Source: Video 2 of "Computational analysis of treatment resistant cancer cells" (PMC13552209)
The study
The author uses automated tracking of fluorescent microtubule plus-tip markers in live cancer cells to measure microtubule dynamics, and asks how these relate to drug response. One part compares renal carcinoma cells lacking the tumour suppressor pVHL with cells in which it is put back, including under the microtubule drug nocodazole.

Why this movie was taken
There is no caption; the file number and text point to VHL-/- renal cell carcinoma cells (RCC-4) given 40 nM nocodazole. Single panel, one cell. The grey signal should be a GFP-tagged EB3 marker, which binds growing microtubule tips and forms small comets. The green dots are not explained; they are probably computer detections of comets, so some may be false. Similar movies were taken every 0.5 s by spinning-disc confocal with a 100x objective, but this movie's interval, scale and time of drug addition are not given. The file has 239 frames, about 80 distinct, so many are repeats.

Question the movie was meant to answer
Do the number and distribution of growing microtubule tips change over time in a pVHL-deficient cell exposed to nocodazole, and if so how?

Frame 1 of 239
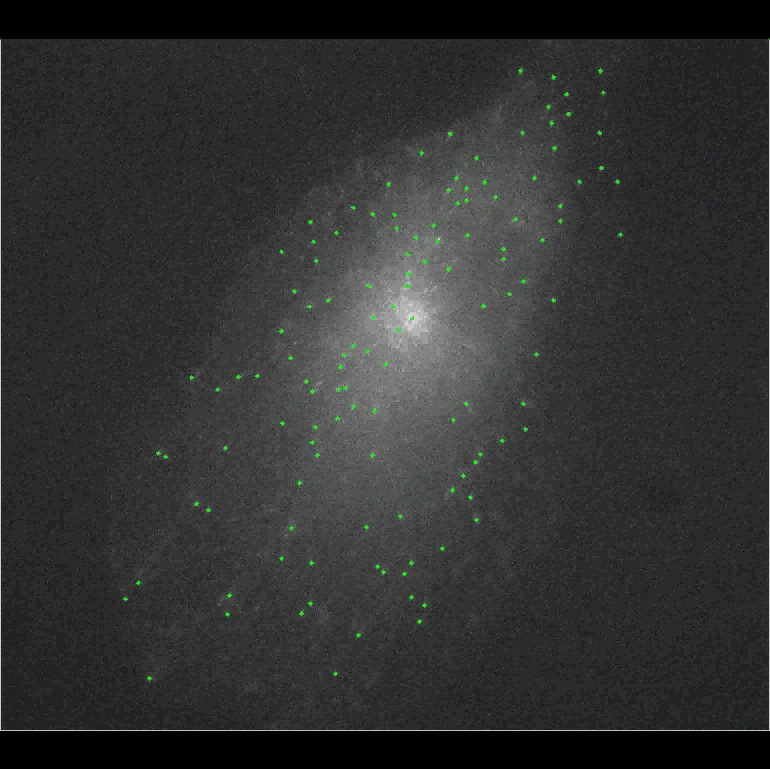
This is a single elongated cell, probably a VHL-null renal carcinoma cell, whose microtubules appear to radiate from one organising centre. Microtubules lengthen by adding GTP-tubulin at their plus ends. EB3 binds the freshly added, stabilising cap and lets go as the lattice matures behind it, so an EB3-GFP comet reports a growing end, while paused or shrinking ends go dark.

Nocodazole binds tubulin. In U2OS cells 100 nM roughly halves comet speed and shortens comet lifetime without stopping growth [PMC8657032], whereas micromolar doses dismantle the array. In another renal carcinoma line, VHL loss makes microtubules grow faster but leaves them less stable [PMC12080383], so it may alter how the cell tolerates the drug.

The array still looks centred and extensive: EB3 concentrates at a bright focus, most likely the centrosome, with short streaks around it that suggest continued nucleation and outgrowth. Some 125 marked detections reach from there to the cell's margins and both ends, so growth is probably not confined to the centre. Most marks sit on a faint local EB3 brightening, as real tips should, but few on a distinct comet, and strong haze from unbound or out-of-focus EB3 surrounds the focus, so some may be false. With the time of drug addition unknown, this is only a starting point, not an untreated baseline, and one frame cannot show growth.

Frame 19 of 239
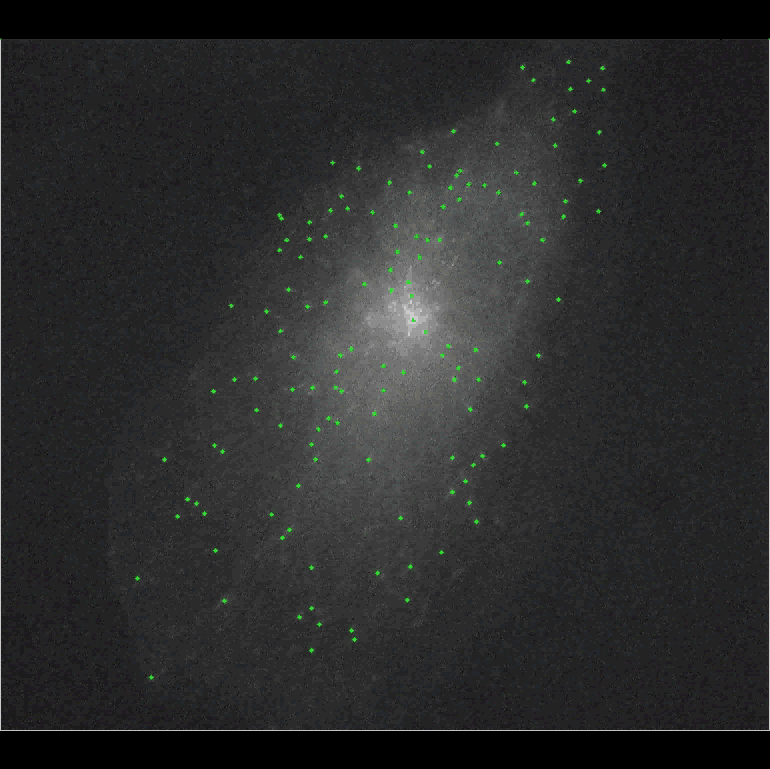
The microtubule array keeps its radial organisation, and its plus ends are growing outward in small steps. Of the detections that can be matched between the two frames, about 70% lie clearly farther from the centrosome and only about 6% nearer, toward both cell ends and both flanks. That radial pattern fits plus ends pointing away from the centre and would not arise from the whole cell drifting. The mean step is only about 0.4% of the visible cell length. It could reflect drug-slowed growth, because nocodazole-bound tubulin hinders addition at the tip, but without scale or interval it gives no speed. Marks that barely move may be slow tips or false detections, since a truly paused end should lose its EB3.

Detections rise, fall and partly recover within a few images, while the EB3-rich focus and its short streaks persist. That swing more likely reflects weak comets crossing the detection threshold than waves of assembly and collapse, so it shows no net gain or loss of growing ends.

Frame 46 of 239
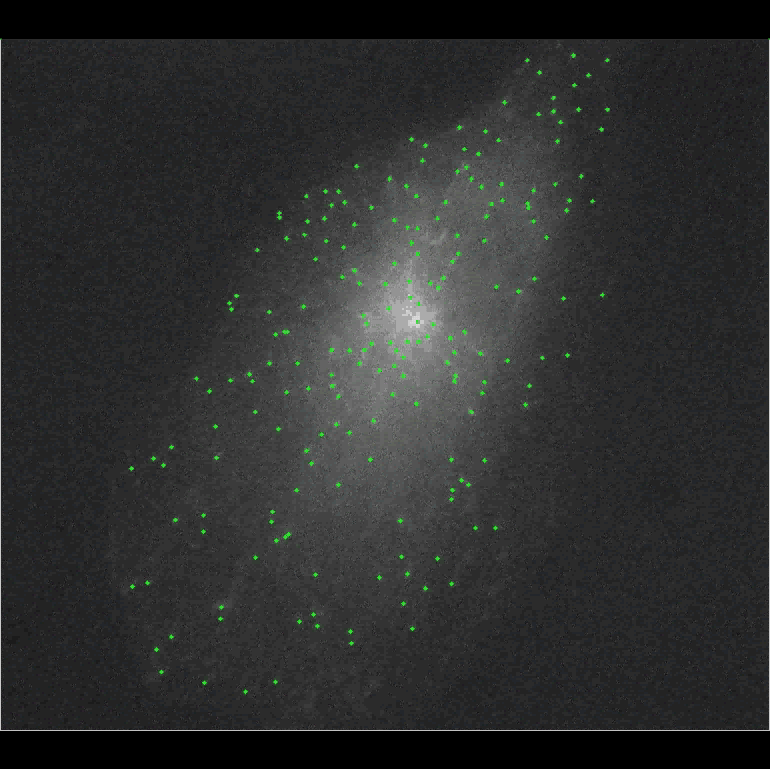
The array holds a steady state, with plus ends still growing outward and no net loss of the radial network: about 85% of matched tips now lie clearly farther from the centrosome. The clearest example is a bright EB3 spot far out toward the broader cell end. It stays visible throughout and creeps a short way farther from the centrosome. EB3 leaves a stalled end within seconds in other cells, so this tip is probably still adding tubulin. Nocodazole hindering addition without stopping it would fit the small step, but a bundle of microtubules could look similar.

Around the centrosome the bright EB3 focus persists, and so does a streak on the side facing the narrow cell end, present at both frames and varying in brightness. This fits continued outgrowth from the centre, though nucleation itself is not resolved.

Detections roughly double, fall and rise twice, at the centre and margins together. Real growth would be unlikely to start and stop in step across the cell while the EB3 pattern barely changes, so this supports the threshold explanation. The higher final count is therefore not evidence of more growing ends.

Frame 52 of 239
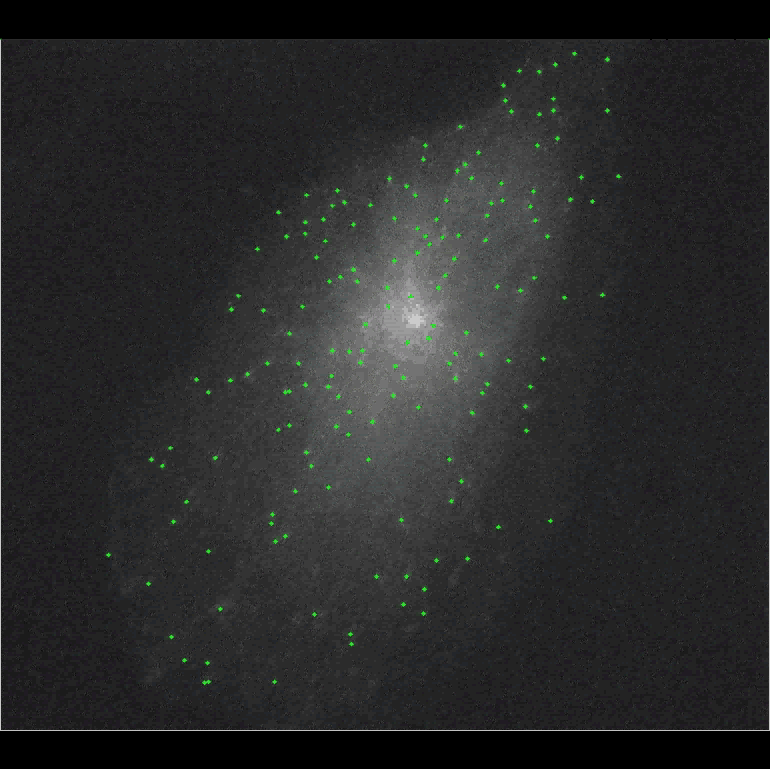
The plus ends keep growing outward and the array shows no net change. Matched detections on both flanks and at both ends lie, on average, about 0.1% of the visible cell length farther from the centrosome, in keeping with the shorter interval. The bright EB3 spot near the broader end persists and has barely advanced, as expected for a tip that adds tubulin in small steps, though a bundle remains possible.

Detections rise and then fall below their starting number. The loss is most obvious around the centrosome, while the bright EB3 focus stays in place and the streak facing the narrow end remains visible beside it. Weak comets are hardest to separate from haze there, so they have probably slipped below threshold, which supports the earlier reading of the swings. A brief dip in outgrowth from the centrosome cannot be excluded, but with the focus and its streak both still carrying EB3, nothing shows nocodazole shutting down nucleation.

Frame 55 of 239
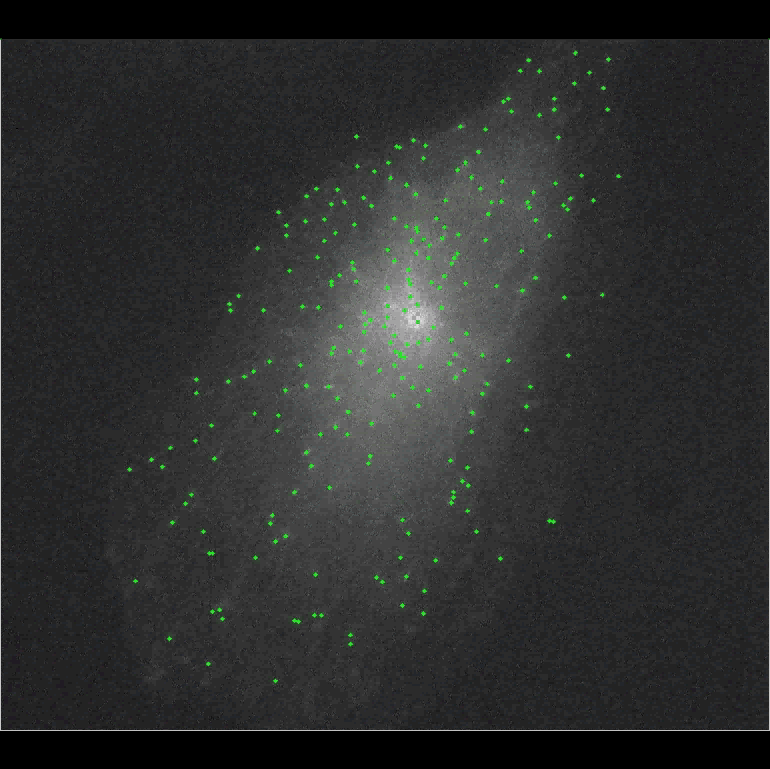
The array keeps growing slowly without a visible burst of assembly. A few matched plus ends, mainly on the flanks and toward the broader cell end, lie a very small step farther from the centrosome, while many others have hardly moved.

Detections rise by roughly half and reappear densely around the centrosome, yet the EB3-rich focus and the array's radial layout are unchanged. New microtubules would fill the cell from the centre outward, but the added marks appear at the centre, midway and at the margins together. This weakens the idea of a real dip in centrosomal outgrowth, though renewed growth of existing microtubules could contribute. Several new marks sit in tight pairs, and three crowd where the bright peripheral EB3 spot had one, so some tips are probably counted twice. The rise is therefore poor evidence for more growing ends or recovery from nocodazole.

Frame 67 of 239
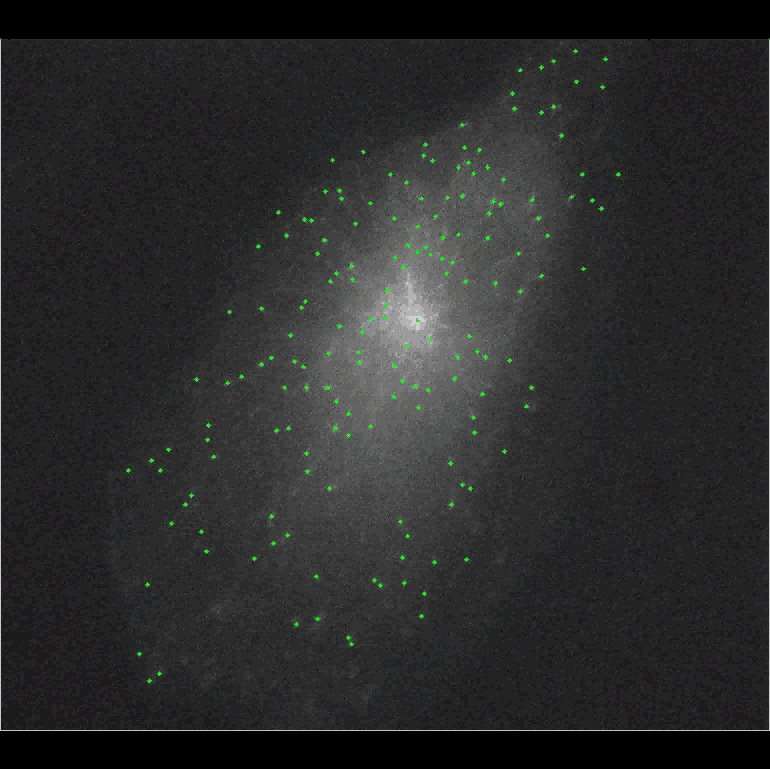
Plus ends are still growing outward and the radial array is intact. Many of the detections that can be matched, most clearly toward the broader end, sit a very small step farther from the centrosome, which fits nocodazole hindering tubulin addition without stopping it.

Detections climb briefly, then drop abruptly to well below their starting number and stay fairly level. The loss is heaviest around the centrosome, yet EB3 remains concentrated there, and the streak facing the narrow end has brightened to its strongest so far with almost no marks on it. Faint EB3 signal also persists without a mark near the earlier bright spot toward the broader end. EB3-bearing structures are therefore being missed, so the fall does not show that growth has collapsed.

The streak is probably one or more microtubules growing from the centrosome along a similar path, or a small bundle. It brightens while the marks around it thin out, the opposite of what a pause in outgrowth from the centre would produce.

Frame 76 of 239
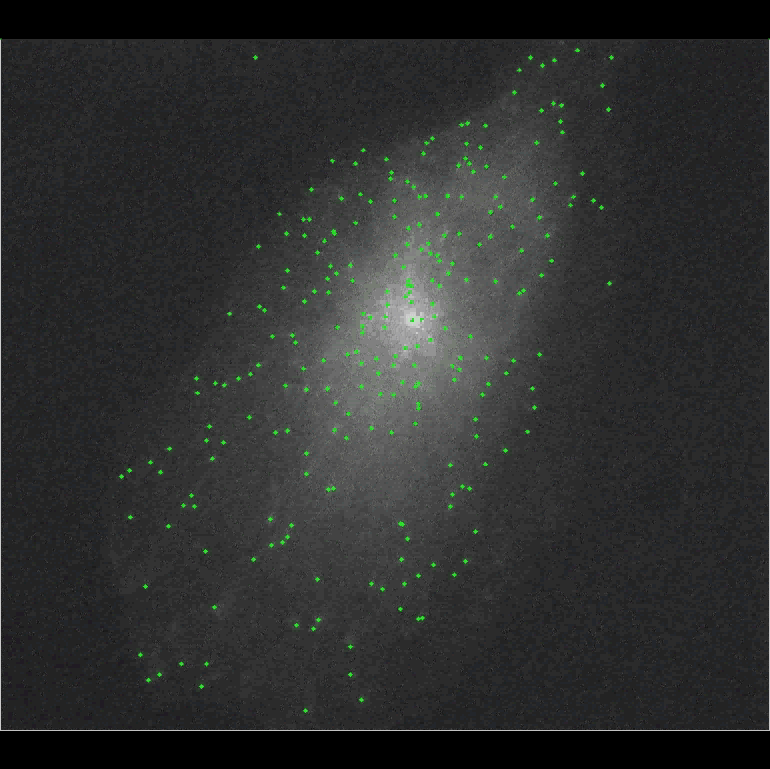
The microtubule array keeps its radial layout while plus ends continue to creep outward. Many detections that can be matched sit a very small step toward the nearer cell end, at both the narrow and broad ends. Those opposite directions fit tips growing away from a shared centre and cannot come from the cell drifting one way.

Detections recover by roughly half, at the centre and margins together, but the EB3 focus does not enlarge or strengthen to match. At least one mark now lies well outside the cell, where no microtubule can be, so the detector also accepts an occasional false spot. The gain is not evidence of renewed assembly.

Near the centrosome, a tight cluster of marks now falls where the streak facing the narrow end stood almost unmarked. This could be several tips following one track, or one elongated EB3 signal counted repeatedly. Either way, outgrowth there probably never stopped under nocodazole, and the earlier low count missed it.

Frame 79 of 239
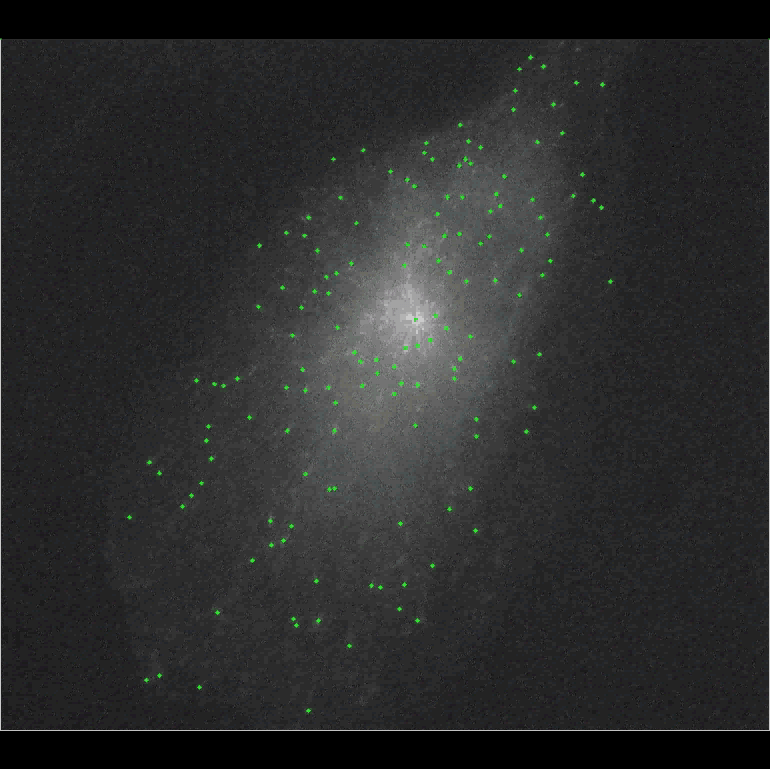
The microtubule array stays radial and centred on the centrosome, with no sign that growth has collapsed. Detections fall by roughly 40% across the centre, flanks and both ends, within a single distinct image. Losing that many growing ends at once would require near-simultaneous stalling and EB3 release throughout the cell, yet the EB3-rich focus persists.

The loss is heaviest on the side of the centrosome facing the narrow end, where the tight cluster of marks has almost vanished. EB3 signal still extends outward there as fine streaks, so the microtubules have probably not gone; most of their marks have. Faint unmarked EB3 streaks also lie on the flank. The streaks look crisper now, but fewer marks cover them and image quality may have changed, so they are not evidence of renewed outgrowth.

The mark outside the cell has disappeared, as expected for a false spot. No single surviving mark moves far enough to be read alone, but averaged together they still step outward, at both ends and on the flanks, by about as much per image as before. The tips that remain detectable are therefore still growing rather than stalled.

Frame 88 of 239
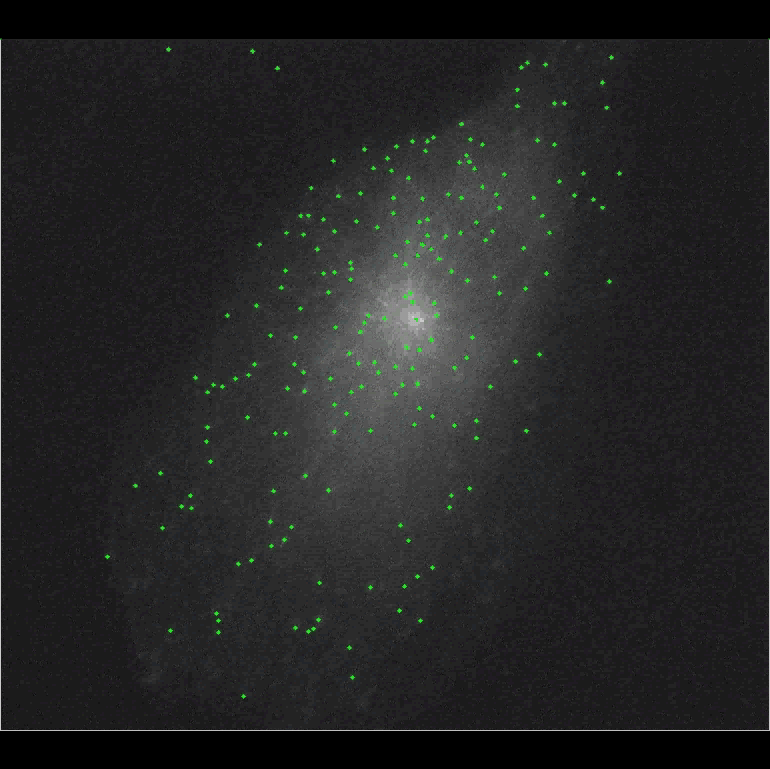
The plus ends keep growing away from the centrosome, and the array shows no net change. Over this longer interval individual directions can be read: many matched detections sit a very small step farther out, most clearly toward the narrow end, and also toward the broad end and flanks. Opposite steps rule out drift.

One mark stays fixed on the EB3 focus. It probably reports EB3 held at the centrosome or many overlapping newborn tips, not one growing end.

Detections surge by more than half, most densely on the side of the centrosome facing the narrow end, then fall back and finish moderately above their start. Most marks that vanished in the previous drop reappear close to where continued outward growth would have carried them, far more often than chance predicts, so those tips were probably missed rather than lost. The EB3 focus does not strengthen with the surge. Three final marks lie outside the cell, but false spots at that rate can explain only a little of the gain. A brief burst of nucleation should leave comets spreading outward, and none is evident; recovery from nocodazole is therefore not supported.

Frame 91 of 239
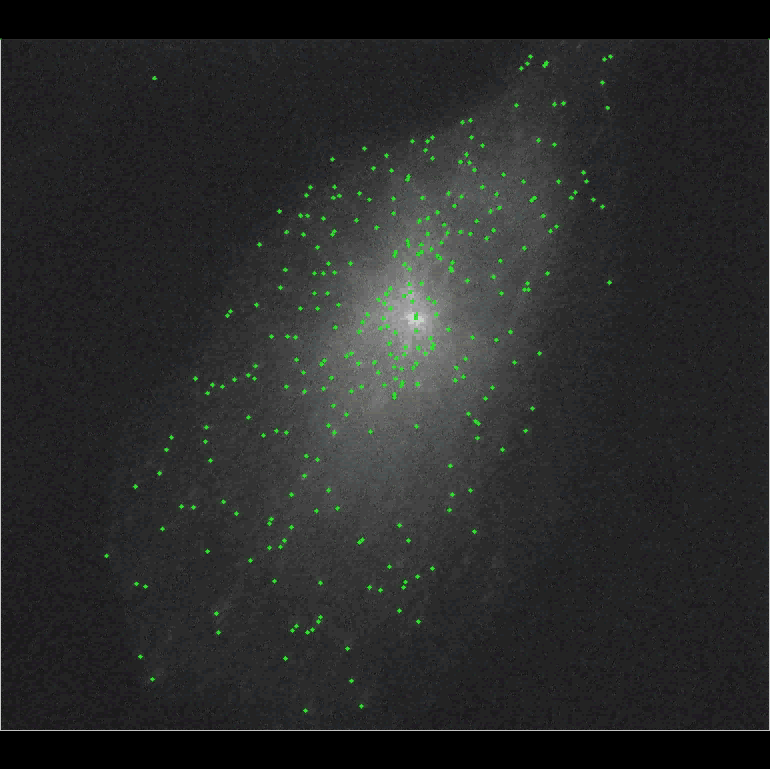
The microtubule array keeps its radial layout, and its plus ends still creep outward over this single image step. No one mark moves far enough to judge alone, but the matched detections together lean away from the centrosome, so as a population they are growing rather than stalled; some individual ends could still be paused.

Detections rise by at least a third, most densely in a ring around the centrosome. This time the EB3 focus and surrounding haze brighten too, as renewed nucleation might predict. However, the area outside the cell also becomes lighter, so a change in image brightness or contrast probably contributes. The new marks also appear at several distances from the centrosome at once, and tips advancing in such small steps could not have covered that ground from the focus in so short a time. Weak EB3 signals crossing the detection threshold explain this better.

Close pairs of marks roughly triple, and the single mark on the focus has become a close double, so some structures are probably counted twice. If the ring is a real cohort of young tips, it should move outward together next.

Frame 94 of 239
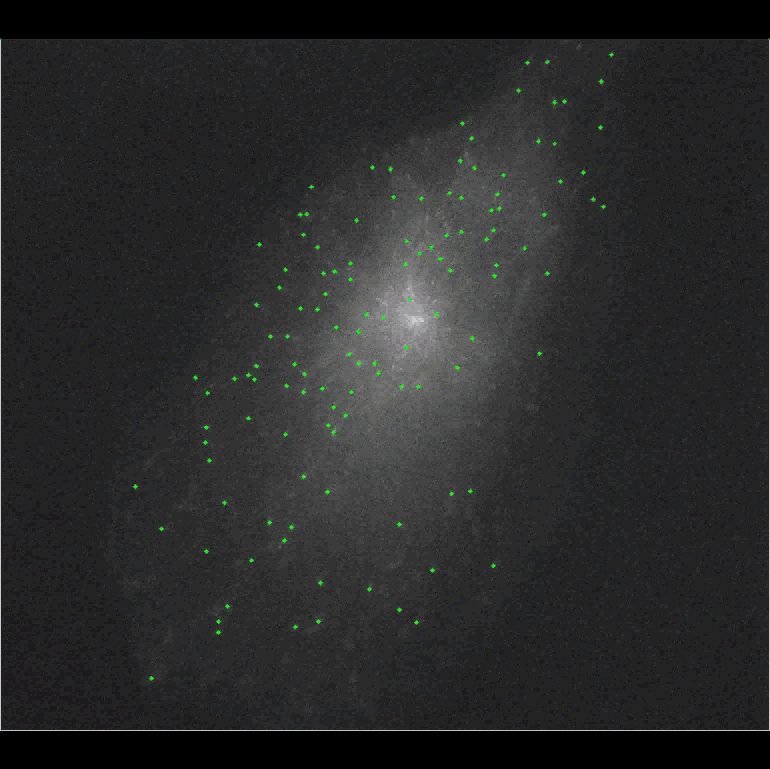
The array remains radial and centred on the centrosome, and the ring of detections does not behave like a cohort of young microtubules. It almost disappears instead of moving outward together, so the last note's test counts against a burst of nucleation.

Detections fall by more than half across the centre, flanks and both ends, within a single image step. Nocodazole already in the cell would be unlikely to stall that many plus ends in such near-unison, and EB3 has not left the array. It still fills the focus, which has now lost its marks, and fine unmarked EB3 streaks reach from there toward the narrow end. Most of the lost marks were therefore probably weak or false detections, although some tips could have paused or left focus.

The surviving marks still lean outward when averaged, clearly toward the broad end but not measurably elsewhere in so short a step. The streaks look crisper, but so does the whole image, and fewer marks cover them, so this is not renewed outgrowth.

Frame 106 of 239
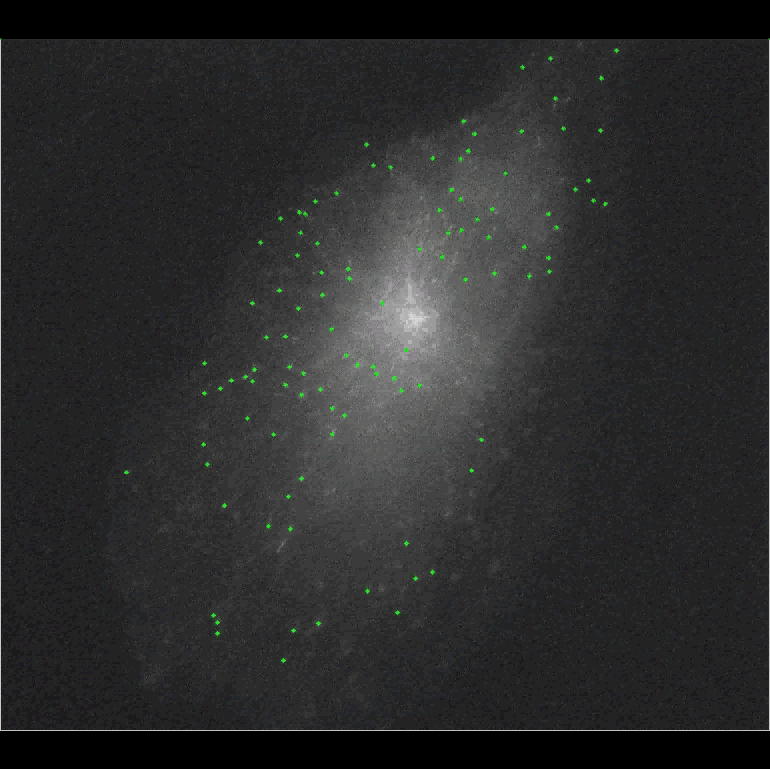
Plus ends across the array are still growing away from the centrosome. Most detections that can be matched toward the broad end, and many on the flanks and near the narrow end, lie a very small step farther out.

The clearest growing end is now toward the broad end: a short EB3 streak lying roughly along a line from the centrosome, as a comet on an outward-growing microtubule should. It carries no mark, though one sat there before, so the detector misses even distinct comets. At the centrosome, the streak facing the narrow end also stands out almost unmarked, arguing for persistent outgrowth there.

Detections climb by more than half, then drop abruptly to somewhat below their start, while the EB3 focus persists. About half of the marks that vanished in the previous drop reappear where continued outward growth would place them, against about one in ten by chance, so many of those tips had gone undetected rather than stopped. The rest were brief, as weak or false detections would be. Neither swing supports recovery from nocodazole or a collapse of growth.

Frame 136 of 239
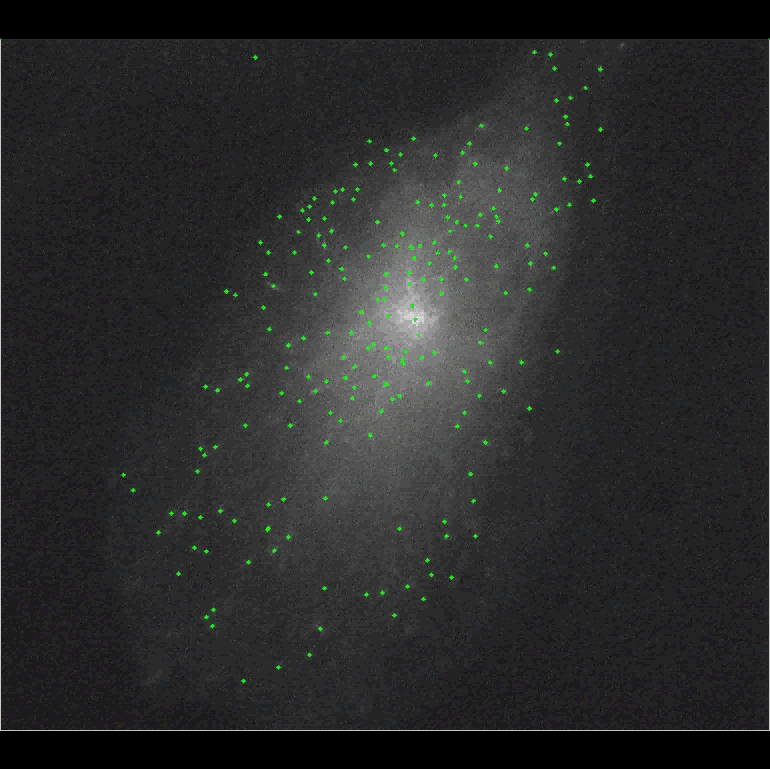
Plus ends keep growing outward and the array stays radial and centred on the centrosome. Most matched detections, near both ends and on both flanks, sit a small step farther out, while others barely move. The distinct EB3 streak toward the broad end persists for much of this interval. A mark now lies just beyond its earlier position, probably the same tip advancing, as expected if nocodazole hinders tubulin addition without stopping it.

Detections climb to nearly three times their start, with a dip on the way, then drop part-way and level off at about twice. This higher count lasts longer than the ring did, so some added growth is possible. However, it appears everywhere at once, with no cohort spreading from the centrosome. Some 85% of the marks that vanished just before this interval come back where continued outward growth would place them, against one in ten by chance, so much of the climb is old tips being seen again. At the peak, marks crowd onto the single EB3 focus, so overcounting contributes too. Recovery from nocodazole remains unsupported.

